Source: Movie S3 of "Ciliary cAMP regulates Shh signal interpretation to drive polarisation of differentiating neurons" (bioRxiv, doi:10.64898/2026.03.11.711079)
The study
The authors image differentiating neurons live in slices of embryonic chick spinal cord (neural tube). They test how two Shh signalling modulators found in the primary cilium, Smo and GPR161, affect newborn neurons, including their shape and axon formation.

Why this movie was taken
It is the GPR161 knockdown condition; a separate movie shows the control, an shRNA against firefly luciferase. Embryos were electroporated at Hamburger-Hamilton stage 10-12, incubated overnight, sliced and cultured in collagen. Neurogenin-2 was added to promote neuronal differentiation. Magenta is RFP from the three mixed GPR161 shRNA constructs and marks transfected cells; green is GFP-GPI, a cell membrane marker (printed "GFFGPI" in the frames). Single panel, widefield z-stacks (40-50 sections, 1.5 µm apart). The printed clock runs from 0:00 to 7:10, read as hours:minutes; the methods give 10 min intervals for imaging without F-actin labelling. File frames may repeat time points. No scale bar is visible in the frames supplied; tissue orientation is not labelled.

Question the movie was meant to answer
How do the shape and processes of a differentiating neuron behave over time when GPR161 is knocked down?

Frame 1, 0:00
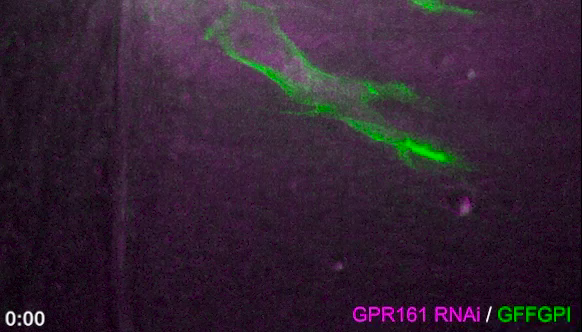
The cell here is a transfected neural-tube cell that Neurogenin-2 is pushing towards a neuronal fate. In the chick spinal cord, a newborn neuron sheds its apical tip, withdraws its apical process and rebuilds a primary cilium as it starts to form an axon; disrupting that cilium blocks axon extension or makes axons collapse [PMC7252506]. In canonical Shh signalling, GPR161 keeps ciliary cAMP and PKA activity high, and Smo activation sends GPR161 out of the cilium and relieves that brake [PMC7017137]. In newborn neurons the two are not simply opposed: both accumulate in the rebuilt cilium, Gli-driven transcription stops, and blocking Smo collapses axons [PMC7252506]. Knocking down GPR161 therefore asks whether the rebuilt cilium needs it for the neuron to extend and keep a process.

At the start the cell is already polarised but not simple in form. GFP-GPI outlines a broad, elongated body, with weak RFP inside consistent with shRNA expression; how far GPR161 has fallen cannot be seen. One end divides into a short, blunt branch and a longer one with intense membrane signal near its tip, perhaps from folded or stacked membrane. A thin, filopodium-like side process leaves near the fork, and a small protrusion projects from the opposite end of the body. None is yet identifiable as an axon, and without known tissue orientation I can't say which end is apical. Part of another labelled cell lies nearby.

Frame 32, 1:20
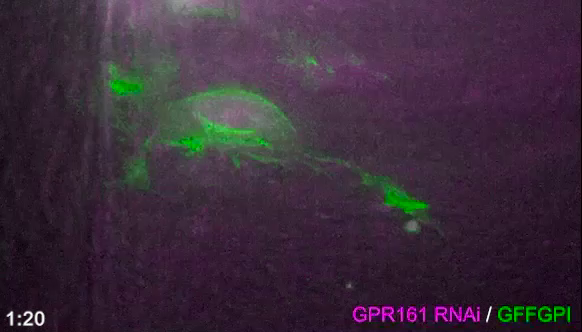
The neuron is sending out and remodelling processes at both ends rather than settling on one axon. By 0:10 the short branch of the fork is almost gone, and the longer one spreads into a growth-cone-like tip that is broad at 0:20. By 0:30 this process has collapsed into dense, spiky membrane close to a more compact soma. It re-extends within 20 min, and at 0:50 is a thin neurite with a passing swelling along it, perhaps transported membrane. Between 1:00 and 1:20 it shortens, its tip pulling back toward the cell body.

Meanwhile the opposite pole, which carried only small protrusions, sprouts several at 0:30 as the front collapses, one becoming a substantial process by 0:40. Its GFP-GPI-rich end reaches the tissue line at 0:50 and splits into two arms by 1:00, possibly because it met a boundary. The soma follows: from 0:30 to 1:20 it moves about half its own length toward that line, with membrane ruffles and spikes beneath it by 1:20.

This speed suggests actin-driven protrusion without lasting microtubule stabilisation. Altered cAMP/PKA signalling after GPR161 loss could contribute, but one cell without its control cannot show that.

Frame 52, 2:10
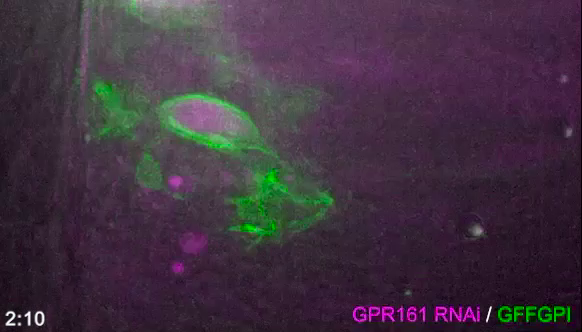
The neuron now drops its longest neurite abruptly while keeping its growth-cone machinery active. Until 1:50 this neurite holds its length, and its tip alternates between branched and narrow as if probing. By 2:00 the tip has pulled back and curls toward the soma, and by 2:10 it is a broad, many-pointed membrane fan on a short stalk. Such rapid collapse suggests lost adhesion plus actomyosin contraction, probably with too few stable microtubules to hold the shaft. The fan's spikes suggest that actin protrusion continues.

At the opposite pole, the process reaching the tissue edge thins after 1:30, and a new spread of membrane appears there by 2:10. Ruffles below the soma become a long spike at 1:40, then shrink to a small triangular patch, tethered by a thread at 2:00 but not visibly at 2:10, so it may have been shed.

The soma condenses into a compact oval. A side process above it also lengthens and disappears, though its ownership is uncertain. No axon has been chosen yet.

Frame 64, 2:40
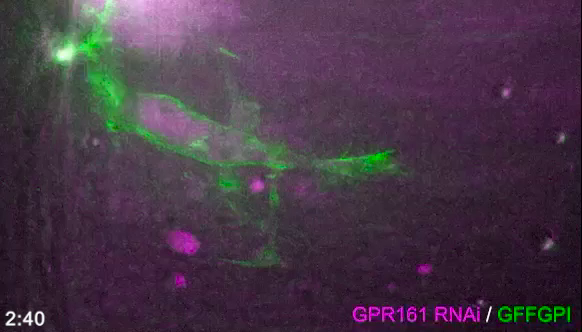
The neuron rebuilds a neurite from the collapsed fan, so losing the earlier one did not end its ability to extend. By 2:20 the fan has split into several spiky arms. By 2:30 the arms pointing away from the soma have gathered into one growth-cone-like tip, and by 2:40 that tip leads a longer, slender process. The other branch persists only as a thin strand with a spread foot, probably still held by adhesion. This looks like competition between branches, with membrane and cytoskeleton shifting to the winner, and the soma tapers toward it. A membrane-rich spot inside that side of the soma could be Golgi or recycling endosomes.

The opposite pole forms a compact, GFP-GPI-rich ending at the tissue edge by 2:30, then a thick process bending along it. Its link to the bright structure beyond is uncertain.

The triangular patch was probably not shed: it rounds up against the soma and shrinks to a small bump, suggesting reabsorption. With both poles extended, there is still no committed axon.

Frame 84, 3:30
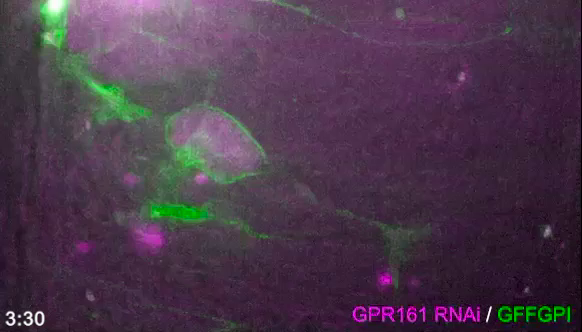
The neuron is letting go at the tissue edge, and its soma follows the surviving neurite. From 2:50 to 3:10 the soma tapers into the thick process there. That link thins at 3:20, and by 3:30 a gap separates a rounded soma from a spiky-ended, GFP-GPI-rich remnant. The soma has also moved away from the edge relative to nearby spots, as expected if adhesion there fails while tension pulls forward. The remnant may be severed, joined by a thread too faint to see, or partly a neighbour's, so my earlier assignment of the whole process to this cell is less secure.

The opposite neurite advances, but its shaft thins while its tip keeps forking, so it is not clearly a consolidated axon.

The losing branch's spread foot disappears by 3:00. Membrane beneath the soma then gathers into a compact mass that sends out a thin process by 3:30, perhaps a new neurite or another cell's. The patch I thought reabsorbed may have contributed.

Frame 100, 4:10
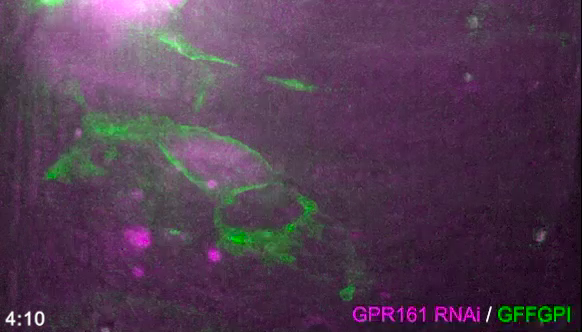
The neuron re-establishes its tissue-edge process while its leading neurite fails, so dominance swings back to the opposite pole. At 3:40 a GFP-GPI-rich arm bridges most of the gap to the soma. By 4:00 a broad process joins them, and by 4:10 the soma is spindle-shaped and tapers into it, with a second, triangular ending branching off. The 3:30 gap was therefore not lasting detachment: a thin or out-of-focus link probably persisted, or the cell re-extended.

The leading neurite still has a forked tip at 3:40, with a membrane swelling near the soma at 3:50. By 4:10 its shaft is barely visible and its tip is a small bulb, as in retraction.

The membrane mass below the soma breaks into patches hanging from it on threads at 3:50, supporting this cell's ownership. These become an arc, then a loop around an RFP-poor space, perhaps joined protrusions or the thick rim of a thin lamella, though an RFP-negative neighbour is possible. Still no stable axon.

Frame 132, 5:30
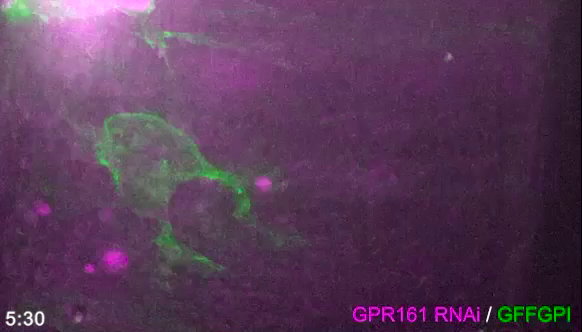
The neuron loses its tissue-edge process again and builds new protrusions from its underside, so the swing toward that pole at 4:10 was brief. By 4:20 the soma ends there in a GFP-GPI-rich knob, separated from an edge remnant that fades to a scrap by 4:30. Part of the shaft's membrane was probably pulled in and part left behind. The old leading neurite's terminal bulb is also no longer visible.

Beneath the soma, the loop thickens into a stalk with a dense membrane patch and a fine spike at 4:30. At 4:50–5:00 a second loop and several spikes appear, then simplify. By 5:30 two stout arms curve around a smooth, round space. Faint RFP inside it at 5:20 suggests that they bend around a weakly labelled neighbour.

The soma broadens from spindle to angular and is briefly two-lobed at 5:20. Its RFP, bright until 4:10, declines from 4:20 and by 5:20 cannot be told from the surrounding haze, although the membrane outline stays sharp and RFP-positive debris nearby stays bright. General bleaching or defocus is therefore unlikely to be the whole cause; the cell may be thinning as it spreads, or losing soluble RFP through a failing membrane. Actin-driven remodelling apparently still outpaces microtubule consolidation, and neither arm is yet an axon.

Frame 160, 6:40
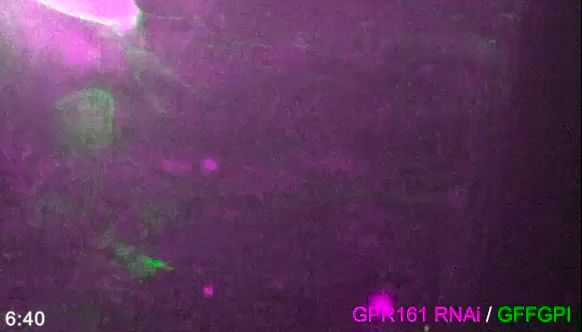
The neuron loses both new arms and its soma rounds, so this attempt at polarity fails too. At 5:40 both arms are still extending: one as a thin shaft with a fine spike, the other as a long, beaded process with a GFP-GPI-rich tip. By 5:50 the soma has pulled away into a spindle, leaving the beaded process as a broken row of patches. This suggests contraction outpacing weakly supported shafts while distal adhesions hold. The other arm lasts longer: the soma still tapers into it at 5:50, and it fades only over the next 30–40 min. The smooth edge between the arms disappears as the soma withdraws, so that edge was this neuron's own membrane stretched between two attachments, though a faint RFP signal in the space at 5:40 means a weakly labelled neighbour may have shaped it.

At 6:00 short stalks remain under a rounder soma; by 6:40 none is evident, and the soma is smaller and nearer the bright structure. A pointed membrane patch persists far below. A fine thread runs from it toward the soma's underside at 6:10, so it was not simply stranded, but no thread is clear by 6:40. Focus may exaggerate the simplification, and the soma's RFP has not returned. Reversible retraction, stress or early death could explain this; there is no clear fragmentation of the soma and still no axon.

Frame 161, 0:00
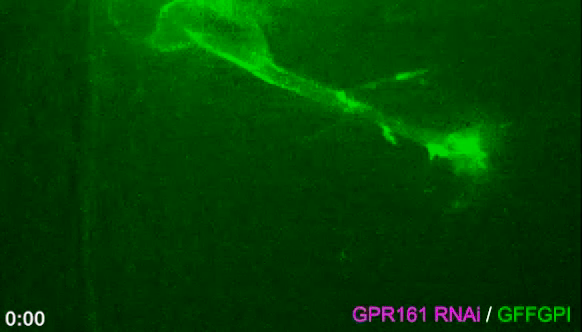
The clock has returned to 0:00 and only the membrane marker is now shown, so this is a replay and not a recovery of the retracted cell. It is the same neuron in the same field, caught about 20 min before the merged recording's first image. Its fate after 6:40 stays open: temporary retraction and decline both remain possible.

At this earlier moment the neuron looks more clearly polarised. Its large soma, partly out of view, tapers into one thick, nearly straight process that ends in a spread, GFP-GPI-rich tip with short points, as a growth cone would. A thin side process with a bright end, a stubby spur and a fainter filopodium-like thread leave the shaft, so it is still probing along its length. The blunt membrane fold at the soma's other end could be a short rear process or an adjoining cell.

A single time point cannot separate an axon from a transient leading process; persistence will be the test. RFP is simply not displayed here, so its absence says nothing about knockdown.

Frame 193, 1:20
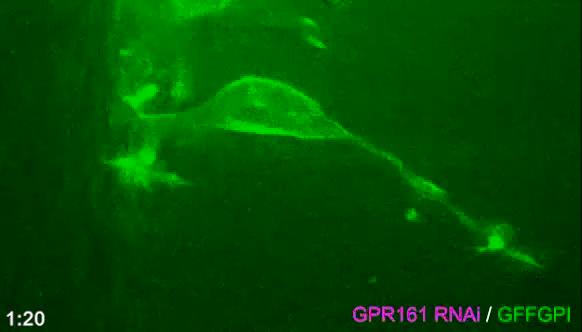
The neuron moves its soma into the thick process, which therefore served at first as a leading process for migration rather than an axon. From 0:10 to 0:50 the soma advances relative to a small membrane spot nearby. It is long and waisted at 0:40, as if the nucleus or soma were squeezing forward, probably driven by actomyosin with microtubule pulling. The rear fold becomes spiky at 0:10 and is gone by 0:40, which favours a short rear process that was withdrawn.

The leading tip keeps remodelling: side branches come and go, and a broad growth-cone-like fan at 0:40 gives way at 0:50 to dense membrane close to the soma. This forks by 1:00, then becomes a longer, slender neurite with a swelling at 1:10 and a branched tip by 1:20.

Meanwhile the rear sprouts new processes at 0:50, and one reaches the tissue edge at 1:10. By 1:20 the soma has stopped advancing and begun to slip back toward that edge, as if the new attachment pulls against the leading neurite. The spiky patch beside that process has no clear link.

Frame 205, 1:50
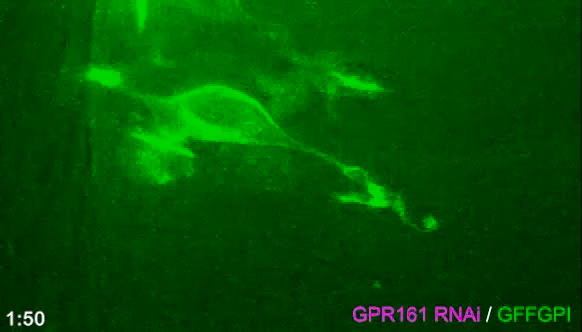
The neuron pulls in its forward neurite while its soma keeps slipping back toward the tissue edge, undoing the earlier advance. Retraction is fast from 1:20 to 1:40: the swellings multiply, then merge into a dense, pointed membrane patch, as if slack membrane piles up while the shaft shortens. By 1:50 this patch has opened into a loop and branches, so the tip is still probing. A thin thread beyond it now reaches the small spot that has lain nearby since early in the sequence. That spot is therefore not a retraction bulb; the neuron is touching it or has become tethered to it.

The rear is active too. At 1:30 a stalk joins the spiky patch to the soma's underside, so the patch I left unlinked probably belongs to this cell. It fades at 1:40 while GFP-GPI-rich membrane gathers beneath the soma, then a ruffled fan spreads there by 1:50. A fine process also links the soma to a dense ending at the edge. Rear adhesion and contraction probably now outweigh forward traction; the leading neurite is not yet a stable axon.

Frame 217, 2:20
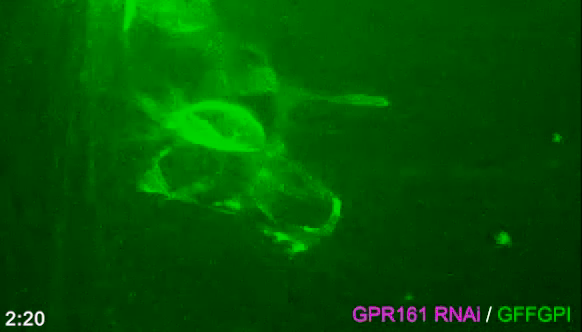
The neuron collapses its forward neurite while also thinning its hold at the tissue edge, so both poles now simplify. The neurite first held out: its swollen tip narrows and points toward the nearby spot at 2:10, while diffuse membrane spreads at its base. Within the next 10 min the straight shaft is gone, replaced by a loop with a dense outer bend and a faint veil back to the soma. The shaft may have buckled as it lost adhesion, or a thin lamella may have spread with a thickened rim. The spot is left outside and lies farther away, so the neuron lost its contact with that separate body.

The edge process shrinks to a thread by 2:10 and leaves only blurred tufts. The underside fan becomes an arched sheet, fragments, then reappears as a triangular outline, suggesting fast lamellar turnover. The soma becomes a compact lens. The slender process above has an uncertain owner, and no axon is established.

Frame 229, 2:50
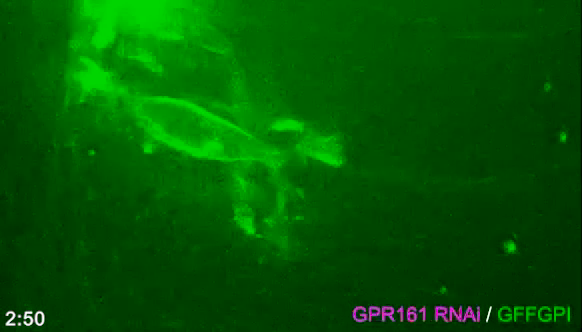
The neuron re-polarises along one axis, so the simplification at 2:20 was brief. By 2:30 the forward loop has become a star-shaped fan with several spiky arms, one of them spanning the old loop to its outer tip; this favours a thin lamella with a thick rim over a buckled shaft. The soma tapers toward this fan. By 2:40 the fan has split into a ragged lower patch and separate forward-pointing tips, and by 2:50 a broad forward ending lies close to the soma's tip while the lower arms fade to thin strands. Membrane and cytoskeleton are probably being redirected to the forward branches, though the links are faint and a neighbour could contribute.

At the tissue edge, a spiky ending re-forms at 2:30 and meets the soma's rear by 2:50. Pulling from both ends probably stretches the soma from a lens into a spindle. The underside triangle rounds into a small pouch and shrinks to a dot against the soma, suggesting reabsorption. The new forward ending is too recent to call an axon.

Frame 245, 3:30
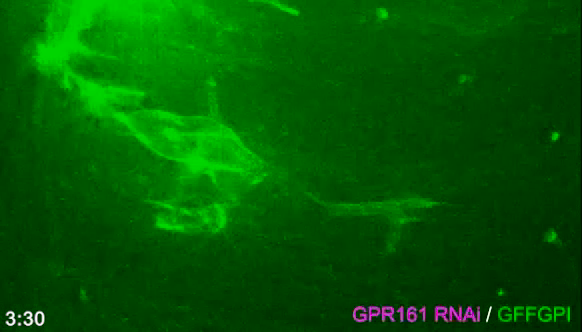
The neuron turns its forward ending into a long neurite, but pushes the growth cone out faster than it builds a sturdy shaft. By 3:10 the soma tapers continuously into a broad, forked tip, so the forward ending I hedged about at 2:50 does belong to this cell. By 3:20 that tip is a triangular growth cone on a thread-like shaft. At 3:30 it has advanced and branched, yet only a fine tail points back toward a blunt-ended soma. The link may be stretched too thin to see, out of focus or severed. Tip traction is probably outpacing the supply of membrane and microtubules.

The competing lower branch holds on by a spread foot at 3:00–3:10, then shortens, while GFP-GPI-rich membrane gathers beneath the soma. A looped patch lies below by 3:30, its link unclear.

The rear process stays thick and joined to the tissue edge, probably opposing forward pull. A slender process above now meets the soma, making this cell its likelier owner. The forward neurite is not yet a secure axon.

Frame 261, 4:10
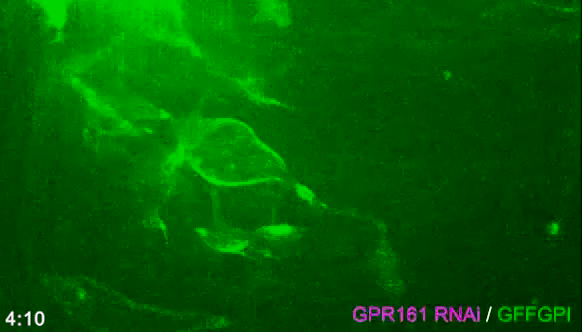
The neuron keeps its forward neurite while its rear lets go, so its soma shifts forward. The neurite I feared was severed at 3:30 was probably continuous: by 3:40 a thin, beaded shaft runs from the soma to the growth cone, and by 4:10 the soma tapers into a GFP-GPI-rich swelling at its base. The growth cone turns rather than advances. Its straight arm is lost by 3:40, and the former side branch becomes a triangular tip with a spike at 3:50, then narrows and fades by 4:10. The swelling could be membrane moving out to feed the shaft, or membrane piling up as retraction starts.

At the rear, a gap opens by 3:50 as the soma rounds. Edge membrane nearly reaches it again at 4:00, then thins, leaving a spiky tuft on the soma. This suggests forward tension is now outpulling rear adhesion.

The underside patch lengthens, then splits into two; thin stalks at 4:10 tie both to the soma, favouring this cell's ownership. The slender process above has faded.

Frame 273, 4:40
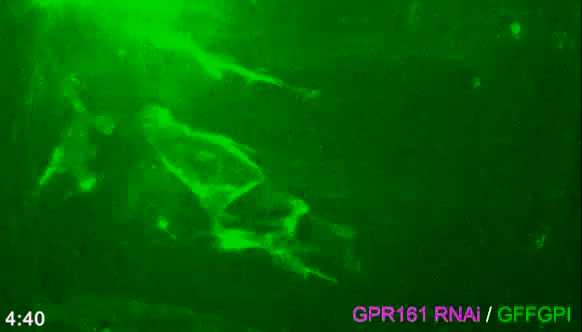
The neuron abandons its forward neurite and moves its outgrowth to the underside, so the axis changes again. By 4:20 the soma's forward tip has lost its shaft. A GFP-GPI-rich knob near the old swelling now joins the underside patches by an oblique arm, which suggests the swelling was membrane piling up during retraction or collapsing sideways. The old growth cone is stranded as a faint streak and bulb that fade by 4:40. Meanwhile the underside stalk thickens, and by 4:40 the soma funnels into it as the patch beyond extends a pointed tip. Membrane and cytoskeleton are probably being rerouted into this branch, but it is too new to call an axon.

The rear release at 4:10 was not final: a broad process rejoins the edge at 4:20–4:30, then breaks by 4:40, leaving a knob on the soma and a spiky remnant. Rear adhesion seems to re-form and fail within tens of minutes. The slender process above now runs from the bright structure, clear of the soma, so a neighbour is its likelier owner.

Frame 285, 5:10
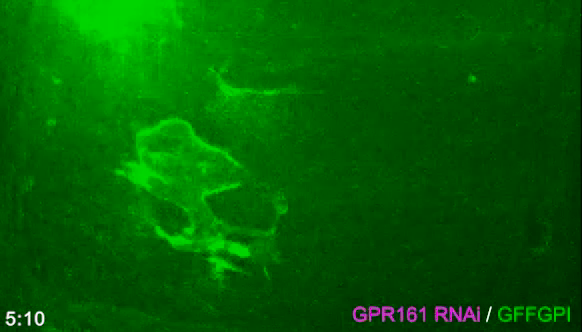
The neuron does not turn its underside branch into an axon; the branch spreads into a broad, many-pointed ending instead. At 4:50 it still looks promising, with a pinched stalk leading to a dense triangular patch and a long pointed tip. By 5:00 that tip has shortened into a ragged fringe, and by 5:10 the patch has broken into several GFP-GPI-rich pieces beneath a wide, faint membrane sheet from the soma. Actin protrusion is probably spreading along the margin rather than staying focused at one tip, with no microtubule-supported shaft to hold a direction.

The oblique arm thins into an arc ending in a small bulb, while a new spiky protrusion appears on the soma's rear flank by 5:10. The dark spaces under the soma are therefore probably gaps framed by arms or thin lamellae, though unlabelled neighbours remain possible.

At the tissue edge, the remnant fades to scraps and the soma's rear knob smooths into a domed end, so rear attachment is not re-formed this time.

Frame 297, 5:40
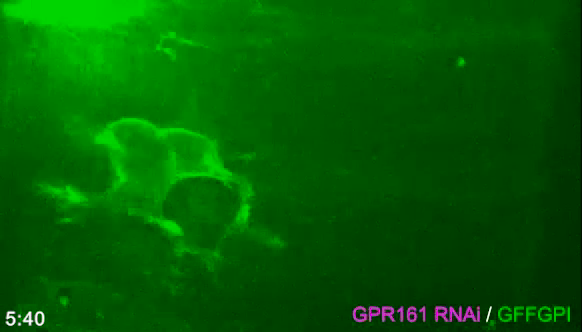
The neuron shifts its outgrowth back to its forward pole, so the broad underside ending was another passing attempt. By 5:20 the soma tapers into the arm that had ended in a bulb. By 5:30 this arm is thicker, with a side spike and a spread foot, and it persists as a curved process at 5:40. Meanwhile the underside pieces condense, then dwindle to a dense GFP-GPI-rich patch and faint scraps, probably as membrane and actin are redirected.

The soma's lower edge is taut and straight at 5:30, but by 5:40 it arches around a smooth, round space. An unlabelled neighbour now seems likelier than I suggested at 5:10, though a slackening edge between two adhesions would also fit. The soma also becomes two-lobed, with a membrane line between the lobes. It may be folding or squeezed; an overlapping cell or division cannot be excluded.

Rear spikes come and go, leaving a frayed patch toward the tissue edge with only a faint link to the soma. Still no axon.

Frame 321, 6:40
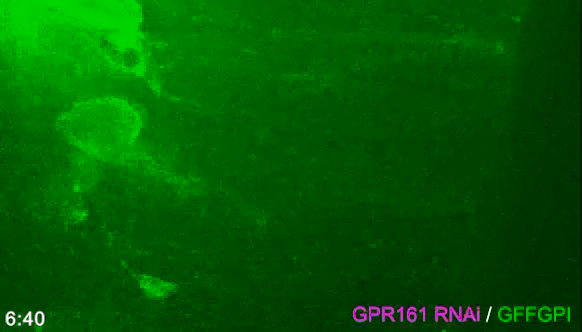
The neuron rounds up and its two new arms fail one after the other, so this bid for polarity ends without an axon. By 5:50 the two lobes merge into one tapering soma and the line between them vanishes, arguing against division. At 6:00 the forward arm bears a fine spike and the lower arm is long and beaded. By 6:10 the soma has pulled into a spindle, and the lower arm is a row of GFP-GPI-rich patches. Contraction has probably outrun shafts with few stable microtubules. The forward arm holds its length to about 6:30, then dims and blurs by 6:40. The round space loses its outline as the soma withdraws, so that outline was this cell's own membrane stretched between adhesions; the faint RFP seen there in the merged recording still allows a weakly labelled neighbour behind it. A thread at 6:20–6:30 ties the far patch to patches nearer the soma, so at 6:40 it may still be tethered.

These are the merged recording's events of 5:30–6:20 seen in the membrane channel alone, so they add detail but no independent confirmation.

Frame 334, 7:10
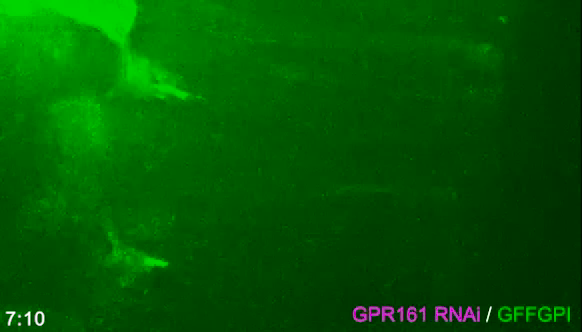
The neuron withdraws its remaining arms and ends the recording with no stable axon. The forward arm, still faint at 6:40, is gone by 6:50, and the membrane beneath the soma breaks into diffuse scraps. The soma changes from an oval to a domed, then narrower body by 7:00, and is only a blurred shape by 7:10. The far patch and the neighbouring process stay crisp as it blurs, so a general loss of focus is not the reason: the soma itself has moved out of their plane or its membrane is deteriorating. Contraction or early decline could explain this, but there is no clear fragmentation.

The far patch stays active: it stretches into a pointed tip with a tail toward the soma at 6:50, then becomes shorter and ragged, and is pronged by 7:10. A hidden thread may still join it to the cell; severed growth cones elsewhere can also stay motile.

By 7:10 the bright structure beside the soma has sent out a stalk ending in a broad, pointed, growth-cone-like fan, most likely a neighbour's. Repeated outgrowth and collapse fits poor process consolidation, but attributing it to GPR161 loss needs the control.

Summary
A newborn neuron normally probes with actin-rich protrusions, then stabilises one as an axon with microtubules, while adhesion and actomyosin tension position the soma. This neuron kept probing but did not visibly stabilise any process. The membrane-only sequence repeats the merged recording with its clock 20 min later, so there is one cell, and only its first 20 min are new.

On the membrane-only clock, the soma advanced into its leading process (0:10–0:50), then slid back toward the tissue edge as a branched neurite formed by 1:20. This neurite collapsed into a loop by 2:20, became a spiky fan by 2:30 and was rebuilt as a long neurite by 3:20–3:50. It was abandoned by 4:20, when outgrowth shifted to the underside. That branch spread by 5:10. Two later arms peaked around 6:00; the lower broke up at 6:10 and the forward one was gone by 6:50. Attachment at the tissue edge repeatedly formed and broke. By 7:10 the soma was blurred, with no stable axon. Actin-driven outgrowth probably outpaced microtubule consolidation, but neither was labelled.

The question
The movie answers this partly. It clearly shows that the neuron repeatedly extended, branched and lost processes at several sites, while its soma alternated between tapered, spindle and rounded forms. The membrane-only frames at 1:50 (forward neurite), 2:20 (loop), 3:40–4:10 (rebuilt neurite), 4:20–4:40 (its loss), 6:00–6:50 (both arms failing) and 7:10 show this best. In the merged sequence, 4:10 shows a process toward the tissue edge and the underside loop.

The separate luciferase control neuron behaves differently: it keeps one axon along the tissue margin at every time point from 0:00 to 4:30, while only tip branches and side protrusions come and go. Two other GPR161-knockdown movies in the study also show neurons losing long processes and ending rounded or with short ones. That supports a link to GPR161, but these are single cells, the control neuron already has its axon at the start, and knockdown was not measured here. The cell's health is also uncertain: its RFP sinks to background between 4:10 and 5:20 on the merged clock while its membrane outline stays sharp, and its soma alone blurs at the end.

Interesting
1. Membrane swelled at the neurite base before the shaft was lost (membrane-only 4:10–4:20), and swellings accumulated during retraction at 1:30–1:40. Membrane retrieval may accompany or precede collapse. The sequence is moderately clear; the mechanism is a guess. Imaging endosomes, microtubule tips and F-actin together would show which changes first.

2. Tissue-edge attachment failed and re-formed within tens of minutes, while the soma shifted or changed shape (membrane-only 3:40–4:40); earlier, the soma moved back about half its length once a process reached that edge. Opposing poles may compete mechanically and so decide which process survives. I am moderately sure of the coupling, though hidden links complicate it. Laser-cutting one pole, with adhesion and myosin reporters in control and knockdown cells, would test it.

3. The far patch kept remodelling after its thread to the cell, last clear at 6:30, was lost from view (6:40–7:10). It could be a severed, locally motile growth cone or one tethered by a hidden thread. I am unsure which. Bright cytoplasmic labelling with photobleaching would test continuity; a membrane-integrity dye in the same cell would show whether the lost RFP means early death.

